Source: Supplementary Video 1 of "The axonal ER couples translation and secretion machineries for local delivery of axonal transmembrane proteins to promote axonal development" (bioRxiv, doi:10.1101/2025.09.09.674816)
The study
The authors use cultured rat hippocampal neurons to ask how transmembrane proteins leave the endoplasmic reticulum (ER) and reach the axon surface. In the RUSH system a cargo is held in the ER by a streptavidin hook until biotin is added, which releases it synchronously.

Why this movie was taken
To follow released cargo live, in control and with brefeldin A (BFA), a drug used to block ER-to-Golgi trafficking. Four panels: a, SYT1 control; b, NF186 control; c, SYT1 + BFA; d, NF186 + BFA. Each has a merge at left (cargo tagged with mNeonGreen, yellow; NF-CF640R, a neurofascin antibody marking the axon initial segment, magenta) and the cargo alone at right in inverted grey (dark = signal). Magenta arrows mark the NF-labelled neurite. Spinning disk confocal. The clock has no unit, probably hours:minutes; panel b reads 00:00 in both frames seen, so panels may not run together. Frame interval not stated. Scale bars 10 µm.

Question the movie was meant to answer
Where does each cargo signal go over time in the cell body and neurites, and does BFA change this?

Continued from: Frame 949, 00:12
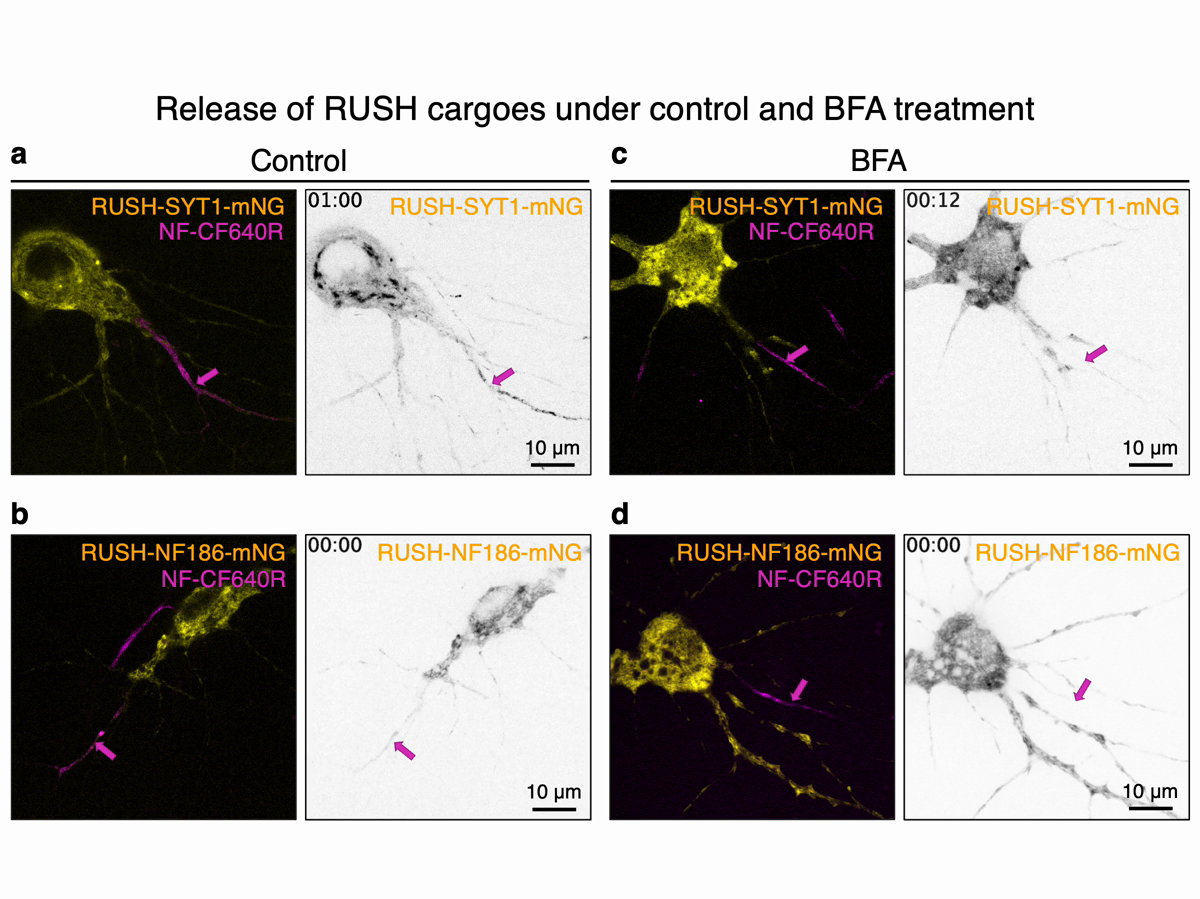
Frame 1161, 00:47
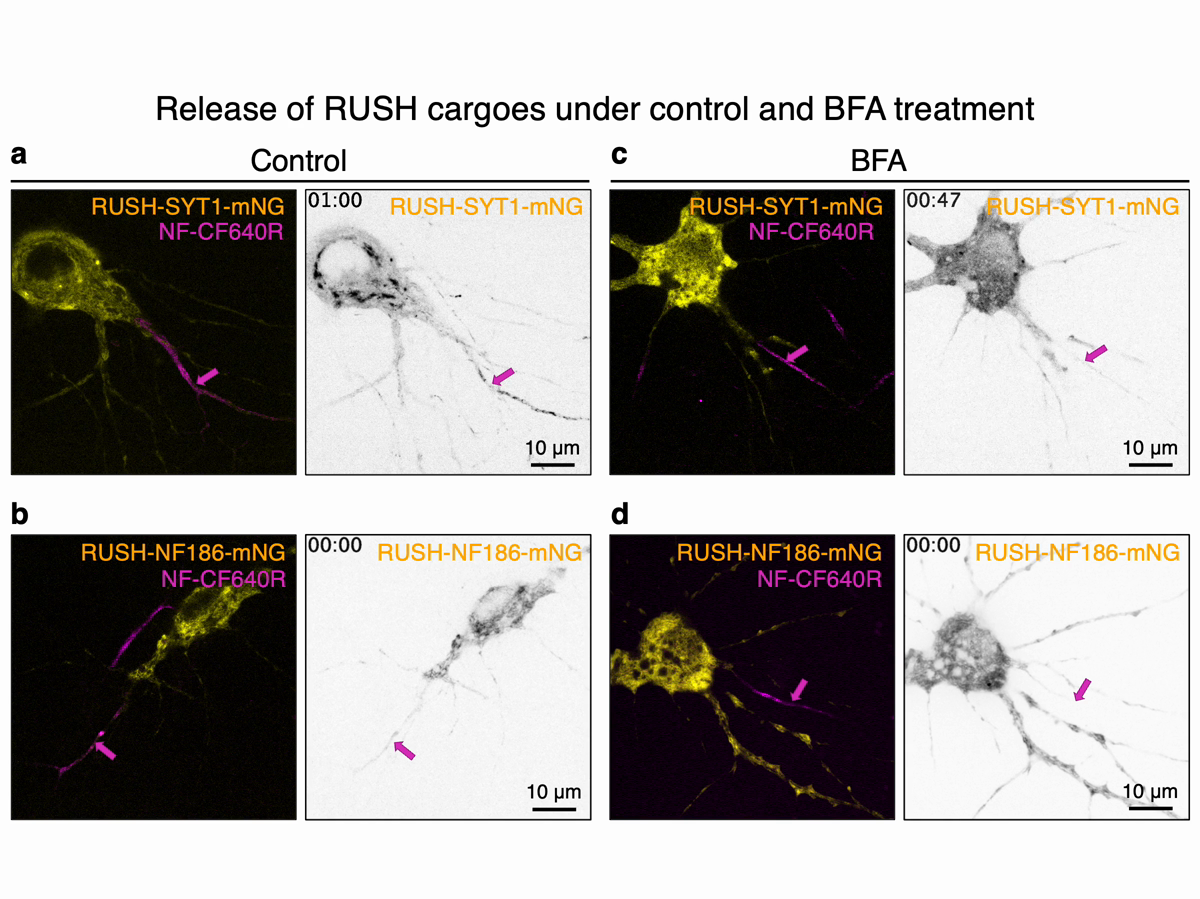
The BFA-treated neuron is retaining SYT1 in an ER-like distribution through the period when the control loaded its presumed Golgi and began filling its axon. From 00:18 to 00:47 the soma keeps its full signal with no perinuclear ribbons. Its coarse patches even out between about 00:15 and 00:24, by roughly 15%, leaving a fine grain. The control ER evened out by a similar amount just before its ribbons formed, so SYT1 is probably unhooked and mobile here too, yet goes no further. The neurofascin-marked neurite keeps a thin, faint line and gains no beads, though the control's was building by 00:43.

This is the comparison the earlier frames could not provide, and it supports a BFA-sensitive step in SYT1's delivery. With ARF activation blocked, cargo that leaves the ER probably has no stable Golgi to enter, or returns to a merged ER–Golgi compartment. Bulk BFA-resistant export is not seen, but so little SYT1 lies in the marked neurite that exit from its local ER could be too sparse to show. A failure of biotin release would also look similar, apart from the smoothing.

The compact spots at the soma margin wax and wane, fading around 00:24 and returning by 00:34, without becoming a larger pool. They may be ER exit sites or Golgi remnants. NF186 under BFA has not yet started.

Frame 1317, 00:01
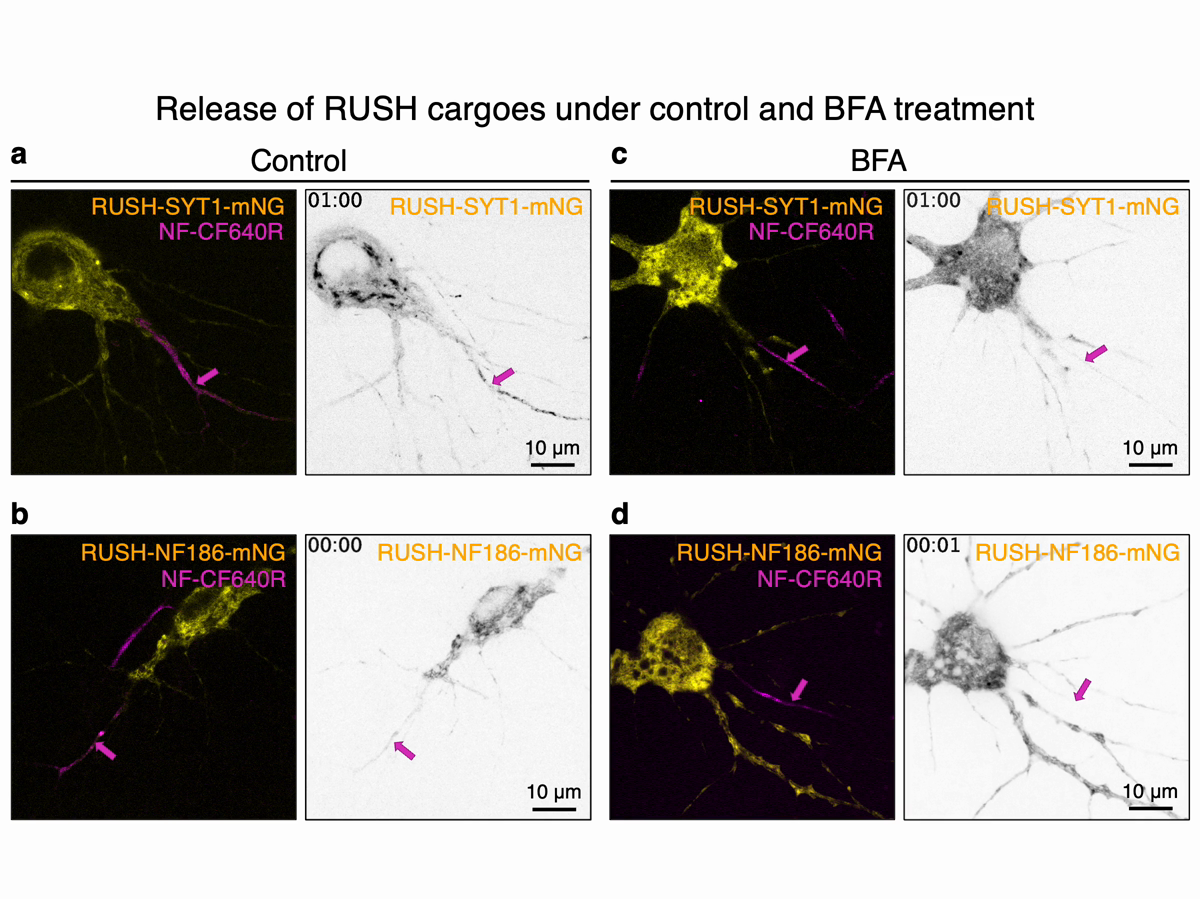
The BFA-treated neuron finishes its hour with most SYT1 still in an ER-like distribution. At 01:00 its soma remains strongly labelled and finely mottled, without perinuclear ribbons, and no beaded line has formed along the neurofascin-marked neurite. The control had loaded its presumed Golgi by 00:28 and filled its axon by 00:58, so a simple short delay looks less likely than a sustained block. Unhooked cargo probably cannot progress through a working Golgi, but failed biotin release is still not excluded.

The cell is not static. The dark spots at the soma margin shift and vary. Signal at the base of the thick process beside the marked neurite has risen by about half over the hour, still as a mesh without puncta, perhaps mobile cargo spreading through continuous ER, though the process may also have moved into focus. Farther out, one cargo patch near the arrow fades at the end, but it had dimmed and recovered earlier, so it does not show export. The round cargo-free spaces come and go without growing steadily.

NF186 under BFA has just started, and at 00:01 it still surrounds its vacuole-like spaces and fills beaded neurites, as at its start.

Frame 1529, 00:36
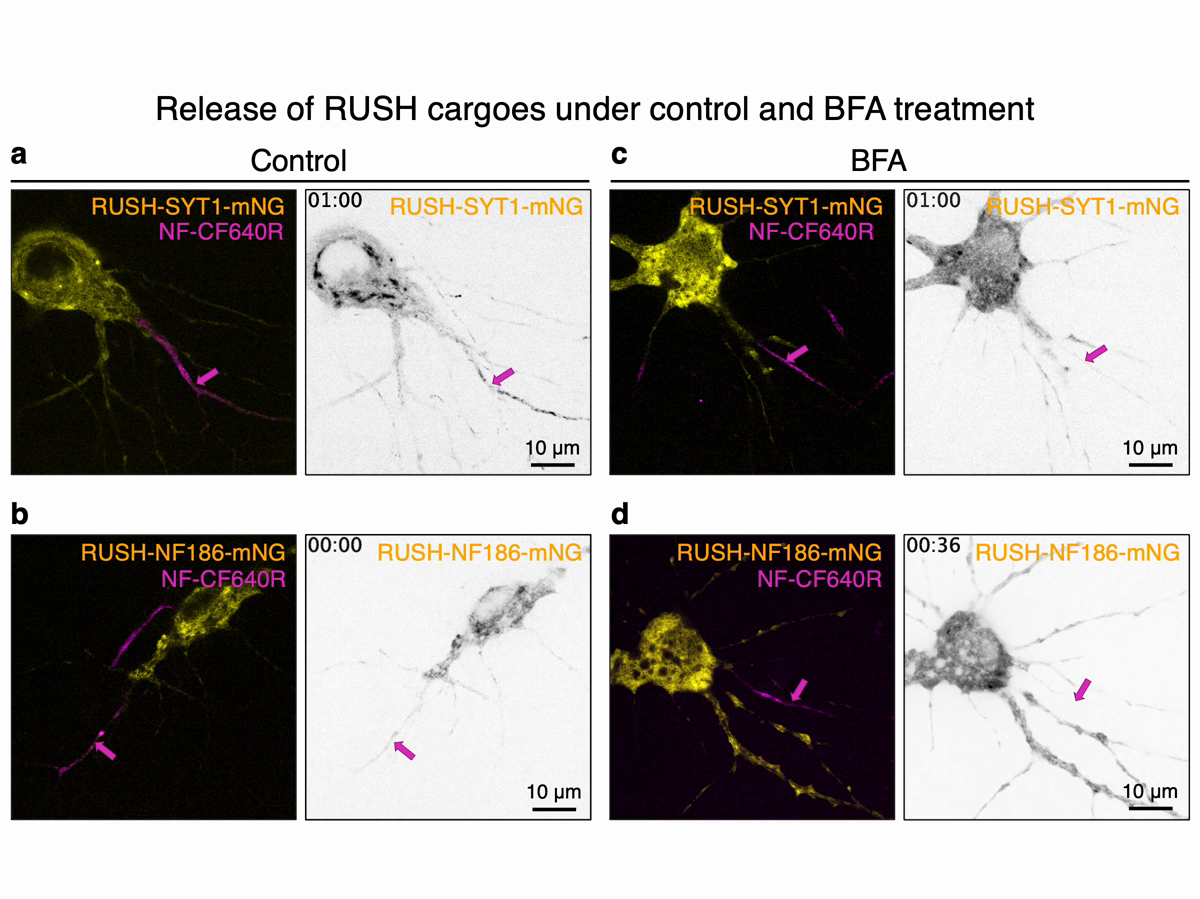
The BFA-treated neuron is holding NF186 in its ER-like distribution through the period when the control cell condensed the same cargo beside the nucleus (00:09–00:24) and sent puncta into its neurites (from 00:21–00:28). Here the soma stays strongly labelled around the vacuole-like spaces, no large perinuclear bodies form, and the neurofascin-marked neurite remains almost empty at the arrow, as it was at the start.

The thick, beaded unmarked neurites keep their full signal instead of breaking into separate puncta, while their bulges become less pronounced. Their ER already holds plenty of cargo, so a local exit route that resists BFA is not visibly draining it.

One dense spot at the soma edge has been there since 00:00, and a second, tiny and rod-like, appears beside the nucleus from about 00:18. The first predates the run, so it cannot be cargo stalled after release; the second may be cargo caught at an ER exit site or Golgi remnant. Neither grows into a larger pool.

Two unrelated cargoes now stall alike, favouring a shared BFA-sensitive step, though unsuccessful release remains possible. The vacuole-like spaces persist without clear enlargement, so this cell's health is a caveat.

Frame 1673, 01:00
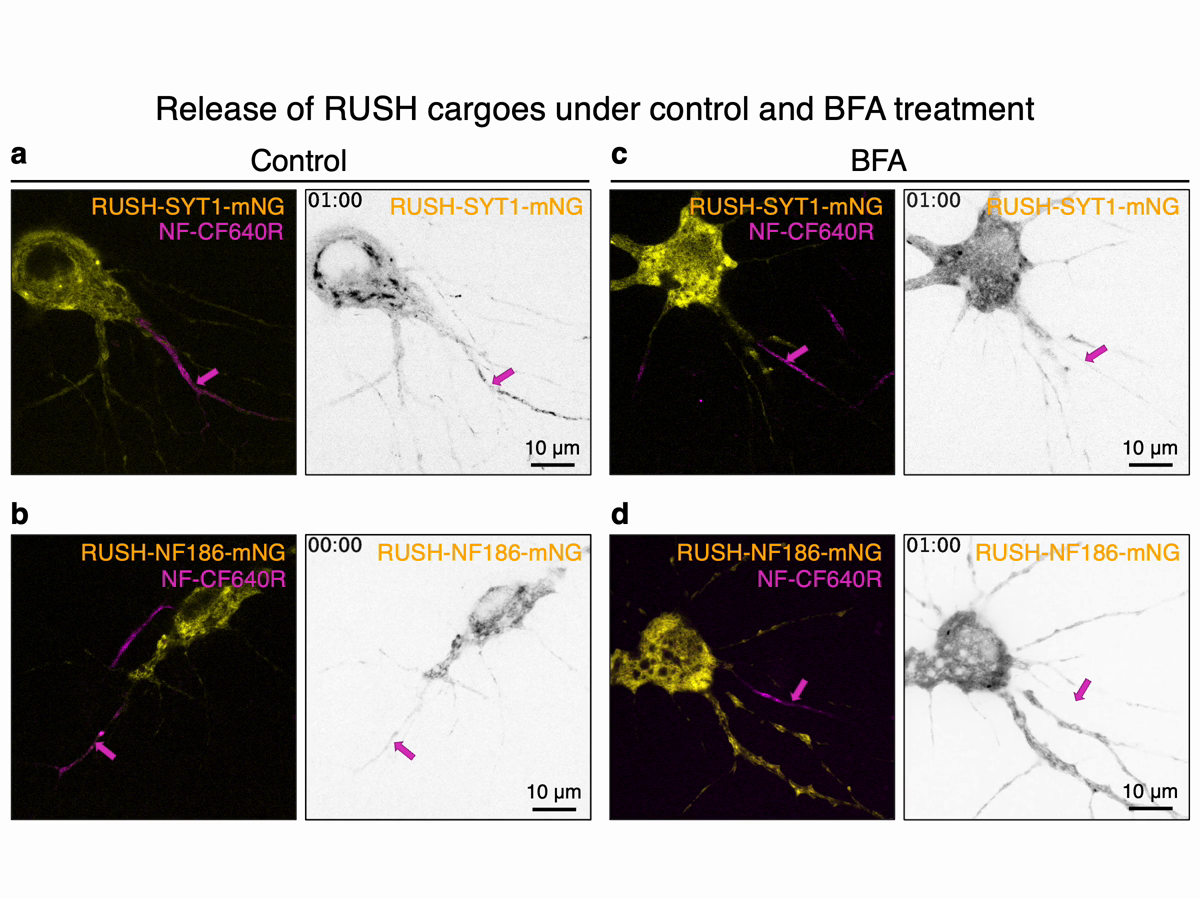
The BFA-treated neuron completes its hour with NF186 still in an ER-like distribution. From 00:36 to 01:00 its soma shows no large perinuclear bodies and no sustained paling, whereas the control was emptying its presumed Golgi into its arbor. The neurofascin-marked neurite stays almost empty at the arrow. The thick unmarked neurites keep their continuous signal without losing cargo and look slightly wider and less beaded than at the start, so their ER is not visibly feeding carriers.

The dense spot at the soma edge persists without growing, and the rod beside the nucleus dims and returns. They hold little of the cargo, and since the first predates the run, they are weak evidence for stalling at ER exit sites. The vacuole-like spaces vary in clarity but do not enlarge, so progressive vacuolation is not what accompanies the stall.

Both cargoes therefore reach neurites after passing through a presumed Golgi stage in control cells, and neither does so under BFA. This supports a shared, ARF-dependent route out of the cell body, though with one cell per condition shown, and with so little NF186 in this marked neurite that its local ER is barely tested. Recovery after BFA washout would help exclude failed release.

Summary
Neurons hold newly made SYT1 or NF186 in the ER until biotin unhooks it; cargo then normally leaves through the Golgi and travels along neurites in carriers. At 00:00 both control cells show reticular cargo and little along the neurofascin-marked neurite. In the SYT1 cell the ER signal first evens out by about 00:15. Cargo then gathers into perinuclear ribbons, presumably Golgi, faintly by 00:16–00:18 and strongly by 00:28, while the ER between them pales by about 30%. SYT1 in the marked neurite rises from about 00:31, roughly fourfold by 01:00. The NF186 cell condenses cargo beside the nucleus by 00:09–00:24. Puncta appear in unmarked neurites from 00:21–00:24 and in the marked one from 00:25–00:28, and the perinuclear bodies shrink by 01:00.

BFA inhibits ARF activation and, in other work, merges much of the Golgi with the ER. Under BFA, both cargoes remain mostly ER-like to 01:00: somata stay strongly labelled, no ribbons or large perinuclear bodies form, and no beaded line fills the marked neurite.

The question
The movie answers this partly: the contrast is clear, but the cause is not fully established. In controls, cargo moves from the ER to presumed Golgi (SYT1 00:16–00:28; NF186 00:09–00:24), then into neurites (SYT1 from 00:31, mainly the marked one; NF186 from 00:21, broadly). Under BFA, neither step is evident through 01:00. This supports a BFA-sensitive, probably Golgi-dependent route for the bulk of both cargoes.

It shows one cell per condition, without a Golgi marker, proof of biotin release, or surface labelling. The merge panels are stills, so neurofascin locates the marked neurite but cannot show live co-localisation. Both BFA cells have very little cargo in the marked neurite, NF186 almost none at the arrow, so sparse exit from local axonal ER remains possible; other movies of this study follow SYT1 released from a hook in axonal ER.

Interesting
First, SYT1 becomes smoother in the ER in both conditions. The control mesh evens out by about 15% before ribbons form, and the BFA cell's patches by a similar amount between 00:15 and 00:24, after which nothing leaves; its thick processes also gain signal. Unhooked cargo diffusing in the ER would explain this and would argue against failed release, though focus or ER remodelling could contribute. Confidence is moderate for the pattern, low for the cause. FRAP with and without biotin, plus BFA washout, would test it.

Second, SYT1 favours the marked neurite, whereas NF186 enters many processes, the unmarked ones first. This could mean selective carriers for SYT1 and broad delivery followed by retention for NF186; in cortical neurons NF186 reaches the initial segment by lateral diffusion from soma and axon-terminal membranes [PMC7511229]. Confidence is moderate for the pattern, low for the mechanism. Releasing both cargoes in one neuron, with surface labelling and longer imaging, would test it.

Third, compact dense spots sit in the soma of both BFA cells and of the SYT1 control, and several are there at 00:00. They are therefore not a clear sign of BFA-stalled cargo; they may be ER exit sites, clumped ER or cargo that escaped the hook. Only the rod in the NF186 BFA cell and the growth of a marginal spot in the SYT1 BFA cell come after the start. Confidence in any identity is low. Co-imaging SEC31, ERGIC-53 and GM130 would identify them.

